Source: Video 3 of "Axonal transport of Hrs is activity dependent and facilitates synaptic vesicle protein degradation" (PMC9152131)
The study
The authors film fluorescently tagged proteins in axons of cultured rat hippocampal neurons to study how Hrs, an early component of the ESCRT protein-degradation pathway, is transported, and whether neuronal firing affects this.

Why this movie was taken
To image Hrs and the early endosome marker Rab5 together in the same axon. Dissociated neurons were co-transfected with RFP-Hrs (red) and EGFP-Rab5 (green); overlap of the two colours looks yellow. Single merged panel, time-lapse epifluorescence, 40x objective, one frame every 5 s, 50 frames, printed clock 0 to 245 s. No scale bar is visible in the frames shown; the direction of the cell body is uncertain.

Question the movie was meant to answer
Are Hrs and Rab5 on the same or different puncta in axons, and how do these puncta behave over time?

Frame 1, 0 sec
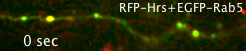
This stretch of hippocampal axon carries early endosomes, the sorting stations for membrane taken up at the surface and at presynaptic boutons. In cells generally, active Rab5 helps generate the lipid PI3P on these membranes. Hrs binds PI3P through its FYVE domain, captures ubiquitinated cargo and recruits the later ESCRT complexes, which bud that cargo into multivesicular bodies for lysosomal degradation. Because most degradative lysosomes lie near the cell body, axons must both receive Hrs and send cargo back, using kinesin and dynein motors on microtubules. The movie asks whether Hrs rides on Rab5 endosomes or on separate carriers, and which of them move.

At the start, Rab5 is concentrated in about half a dozen discrete puncta spaced along the axon, over a faint shaft signal that is probably cytosolic protein and unresolved vesicles. One punctum is strongly positive for both Hrs and Rab5, consistent with an endosome that has recruited ESCRT machinery. Its neighbours are dominated by Rab5, some with a weaker Hrs contribution, so Hrs loading already appears uneven. Overlap at this resolution could also mean separate vesicles crowded in one bouton, and overexpression may enlarge endosomes. A single frame cannot show motility; shared movement would be stronger evidence for a common carrier.

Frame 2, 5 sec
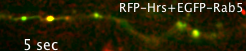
The larger endosomes hold their places over these 5 s: the punctum rich in both Hrs and Rab5, its Rab5-dominated neighbour and the large Rab5 punctum near the far end have not moved along the axon. They are probably tethered or docked, perhaps at boutons, although 5 s is too short to separate a stable endosome from one between motor-driven runs.

Just beyond the double-positive punctum, a diffuse patch has given way to a compact spot with relatively more Hrs than Rab5. It may be a small Hrs carrier arriving or coming into focus, and needs following before it counts as transport. If it persists, Hrs would also occupy structures carrying little Rab5.

Several Rab5 puncta farther along look dimmer and more spread out, and the smallest has nearly faded. Rab5 leaving the membrane or vesicles dispersing could do this, but simultaneous softening at separate sites fits a focus shift better, so I would not infer Rab5 loss.

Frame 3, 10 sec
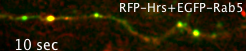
The larger endosomes are still parked. The strongly double-positive punctum and the Rab5 puncta on either side keep their places for a second interval, which fits tethering or a pause in motor-driven transport. Rab5 also reappears as compact puncta beyond the bend, and the shaft sharpens along with them. That supports the earlier focus reading and argues against Rab5 having left these membranes.

The small Hrs-rich spot beside the double-positive punctum persists at essentially the same site, now tighter. It is therefore less likely to be noise, but it shows no transport; it could be a separate Hrs carrier with little Rab5, or an endosome that has lost Rab5.

Near the far end, the blurred Rab5 patch resolves into a brighter punctum containing both Hrs and Rab5, with a fainter Rab5-dominated neighbour. Closely spaced endosomes therefore appear to differ in Hrs loading. Fresh Hrs recruitment is possible, but refocusing alone could reveal this difference.

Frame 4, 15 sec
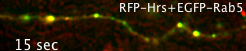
The Rab5-dominated endosome beside the strongly double-positive punctum may have made its first short move, shifting by about half its own width toward that neighbour while the neighbour stays put. Whole-axon drift would have carried both, so a brief motor-driven step or slack in a tether is plausible. However, the endosome also looks dimmer and broader, so defocus or unresolved vesicles changing in relative brightness could shift its apparent centre. The next frames must show whether it continues or returns.

The double-positive endosome still retains both Hrs and Rab5, and the small Hrs-rich spot beside it remains at its site with little Rab5. That persistence strengthens the case for a separate, stationary Hrs structure.

Toward the far end, the larger endosomes stay parked, while small Rab5 puncta become distinct along the bend and beyond the last large one. Sharper local focus probably reveals vesicles that were already there, rather than new Rab5 recruitment.

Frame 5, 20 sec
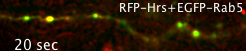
A faint Rab5 vesicle just before the limb descending into the bend makes the clearest move of this interval. It was a small compact punctum there at 15 s; now that site is dim and a similar faint punctum lies more than its own width closer to the double-positive endosome. A short motor-driven step would explain this, although the vesicle is faint and slightly defocused.

The Rab5-dominated endosome holds its new position close to the double-positive endosome. It is compact again, which weakens defocus as the explanation for its shift and makes a short step followed by a pause more likely.

The small Hrs-rich spot on the other side has faded and blurred, with no displaced spot that clearly accounts for it. Hrs could have come off the membrane or its carrier moved away, but defocus is just as plausible.

The strongly double-positive endosome still retains both proteins. Toward the far end, the two large Rab5 endosomes stay parked but show less Hrs than before. Both lose it together as small Rab5 puncta soften, so a focus change is the likelier cause and I would not infer coordinated Hrs release.

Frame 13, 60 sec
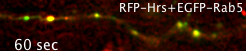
A small carrier runs down the limb into the bend. Rab5 there is an elongated streak at 50 s, then draws together and travels about two to three vesicle widths toward the bend by 60 s, while the large endosomes stay parked. It is followed in every frame and carries both Hrs and Rab5 at 60 s, which fits co-transport by a microtubule motor. Without the cell body's position, I cannot call it anterograde or retrograde. The faint Rab5 vesicle before the limb goes the same way: it sits nearer the double-positive endosome at 25 to 35 s, then creeps back by 60 s to the site it held at the start. It therefore shuttles between two places instead of making net progress.

The Hrs-rich spot is bright at 25 to 30 s but lies slightly farther from the double-positive endosome, with weak Rab5 shifting alongside it, and is back at its old site by 35 s. This is a wobble, or signal switching between two adjacent structures, and Hrs was not lost for good.

The Rab5-dominated neighbour has kept its new position since its small step, so the step was real but led to no sustained transport. The endosomes beyond the bend change Hrs balance with focus, so recruitment is not established.

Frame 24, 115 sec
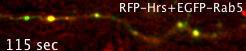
Most of this axon's Rab5 endosomes are stationary over nearly a minute, not just pausing between frames: the strongly double-positive endosome, its Rab5-dominated neighbour and the large endosomes around the bend all keep their sites. Tethering or retention at boutons is probable, though no presynaptic marker tests it.

The carrier on the limb descending into the bend has stopped after its run. It finishes the run by about 65 s, then stays within about one width of that place, still with both Hrs and Rab5. Run and then pause is typical of motor-driven endosomes, and both labels stay together through it. The faint Rab5 vesicle before the limb is parked too, at the site it returned to.

The Hrs-rich spot keeps its place and low Rab5 content, with a separate weak Rab5 body resolved just beside it when focus is sharp, strengthening the case for a distinct stationary Hrs structure. The double-positive side and the far side of the axon blur in alternation, most obviously around 105 s, so focus explains their transient dimming better than protein loss. The bend endosome and the one beyond it gain and lose Hrs together, which also points to focus and not to Hrs recruitment or release.

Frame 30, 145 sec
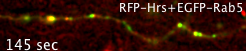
After a quiet minute, several carriers shift at nearly the same time. The Rab5 punctum between the Hrs-rich spot and the descending limb stays put through 140 s, then moves about its own width toward the double-positive endosome by 145 s. The faint vesicle ahead of the limb begins the same move at 135 to 140 s and covers about two of its own widths. The limb carrier also backs up toward them, sharply at 140 s, and is now a streak. The double-positive endosome, the Hrs-rich spot and the bend endosome hold their sites, arguing against whole-axon drift. Separate motor-driven steps would explain the moves, but their shared timing and direction make sliding of a short stretch of axon, or of its microtubules, a serious alternative.

Hrs moves with the punctum but lags behind Rab5 at 145 s, probably because the two proteins are recorded one after the other while it travels.

The large endosome beyond the bend lengthens at 140 s and resolves at 145 s into two Rab5-positive bodies that both carry some Hrs, the outer one with less. It was a single compact body at 125 s in comparably sharp focus, so refocusing alone does not explain the gap. Total Rab5 and Hrs there stay nearly constant, which fits one endosome dividing or two clustered vesicles separating better than a new arrival. A small Rab5 punctum also appears briefly between it and the bend endosome at 140 s.

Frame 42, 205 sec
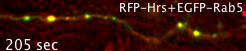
The limb carrier makes the longest run of the movie. It waits on the descending limb until about 170 s, then travels roughly five of its own widths over the shoulder toward the double-positive endosome, mostly by 190 s, and is parked by 200 s. It can be followed in every frame, so this is one vesicle. It stops where the faint Rab5 vesicle had been parked before stepping away, perhaps a favoured docking site. The punctum nearer the double-positive endosome finishes its own step by 150 s and then only jitters, with the faint vesicle parked between the two. This run happens while its neighbours stay still, which favours a motor pulling a single vesicle over sliding of the axon.

Hrs stays with the punctum nearer the double-positive endosome after its step, so the two proteins have travelled together. The slight remaining offset is no larger than on parked endosomes and has no biological meaning.

The paired bodies beyond the bend stay resolved to 170 s, draw together at 175 s and form one endosome from 180 s, with total Rab5 and Hrs about the same as before. They may have regrouped or fused; loss of one body is unlikely. The Hrs-to-Rab5 balance there does not rise, so Hrs recruitment is not supported.

The large endosomes and the Hrs-rich spot remain parked, the spot still with little Rab5.

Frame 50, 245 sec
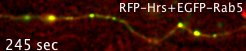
The carrier nearer the double-positive endosome has reversed. From about 210 s it moves away from that endosome, pauses from 220 to 240 s, then steps again by 245 s, covering about its own width in all. The two Rab5 puncta ahead at the shoulder stay nearly put, so the axon is not simply sliding. Its earlier step went the other way, which fits opposing kinesin and dynein pulls, or a loose tether, with little net transport: it has recovered about half of the earlier displacement.

Hrs follows Rab5 through the reversal as it did through the first step, and the two overlap closely during the pause. Hrs therefore rides with Rab5 on this carrier, as far as this resolution can tell. The clear lag seen during the earlier fast step is best explained by recording the proteins one after the other.

The double-positive and bend endosomes remain parked, and the one beyond the bend stays a single body. The Hrs-rich spot turns faint and streaky, its Hrs now spread toward the weak Rab5 body beside it. It wavers with focus, so Hrs release is not established and its separateness is less certain.

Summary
Hrs binds PI3P on early endosomes and begins ESCRT sorting of cargo for degradation. In axons, microtubule motors must deliver this machinery and return cargo, largely toward the cell body. Here the endosome strongly positive for both proteins and those at and beyond the bend stay parked from 0 to 245 s, probably tethered or retained at boutons; the Rab5-dominated neighbour makes one half-width step at 15 s. Real travel is confined to three carriers between the Hrs-rich spot and the bend. A faint Rab5 vesicle shuttles between two sites, leaving one at 20 s, returning by 60 s and leaving again at 135 to 150 s. The limb carrier runs toward the bend from 50 to 65 s, pauses, backs up from about 120 s, and runs about five widths over the shoulder from 170 to 200 s. A brighter carrier holds until 140 s, steps about two widths toward the double-positive endosome by 150 s, then recovers about half of that by 245 s. The endosome beyond the bend appears as two bodies from 140 to 175 s and as one from 180 s. Focus swings between the two sides of the axon, so dimming does not establish protein loss.

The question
Hrs and Rab5 share many puncta, but not evenly. The double-positive endosome and those at and beyond the bend carry both throughout. Other puncta are Rab5-dominated, and a small spot is Hrs-rich with little Rab5 until about 235 s, after which its Hrs spreads toward a weak Rab5 body beside it. Hrs and Rab5 also travel together: on the brighter moving carrier, Hrs follows Rab5 through the step and the reversal, lagging only during the fast step (145 s), as expected if the proteins are recorded one after the other. Separate vesicles moving as a group, or slight signal bleed-through, cannot be excluded. Most puncta are parked; the mobile ones alternate short runs, pauses and reversals. A companion two-protein movie is labelled as drug-treated, so this unlabelled one is very probably the control, but one axon cannot show a drug effect. Direction relative to the cell body and Hrs recruitment cannot be judged. Rab5 endosomes in hippocampal axons can exceed 2 µm/s and are missed at slow frame rates [PMC6385319], so fast carriers may have escaped this 5 s sampling.

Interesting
1. Mobility follows place more than size. The brighter moving carrier is nearly as wide as the parked bend endosome, while the smallest far punctum stays parked, and bright puncta move in companion movies. The three travellers share one stretch of axon, and all shift the same way at 135 to 150 s, yet the later long run is made by one vesicle alone. Local microtubule organisation, activation of motors or brief sliding could explain this. Confidence is moderate for this axon. Imaging microtubules and a presynaptic marker alongside, at endogenous expression and faster frame rate, would test it.

2. The Hrs-rich spot stays at one site, wobbling by less than its width. It could be a maturing endosome that has lost most Rab5, or an Hrs cluster at a bouton. Its position is fairly certain, its identity is not. Labelling Rab7, PI3P and a presynaptic marker, with photobleaching recovery of Hrs, would separate these.

3. The endosome beyond the bend splits into two bodies and becomes one again, while total Rab5 and Hrs stay nearly constant. This could be transient fission and fusion, or two clustered vesicles separating and regrouping; arrival and loss of an outside vesicle is less likely, although display clipping limits that measure. Confidence in fission is low. Faster super-resolution imaging, with photoactivated Rab5 or a lumenal cargo in one body, would show whether contents mix.

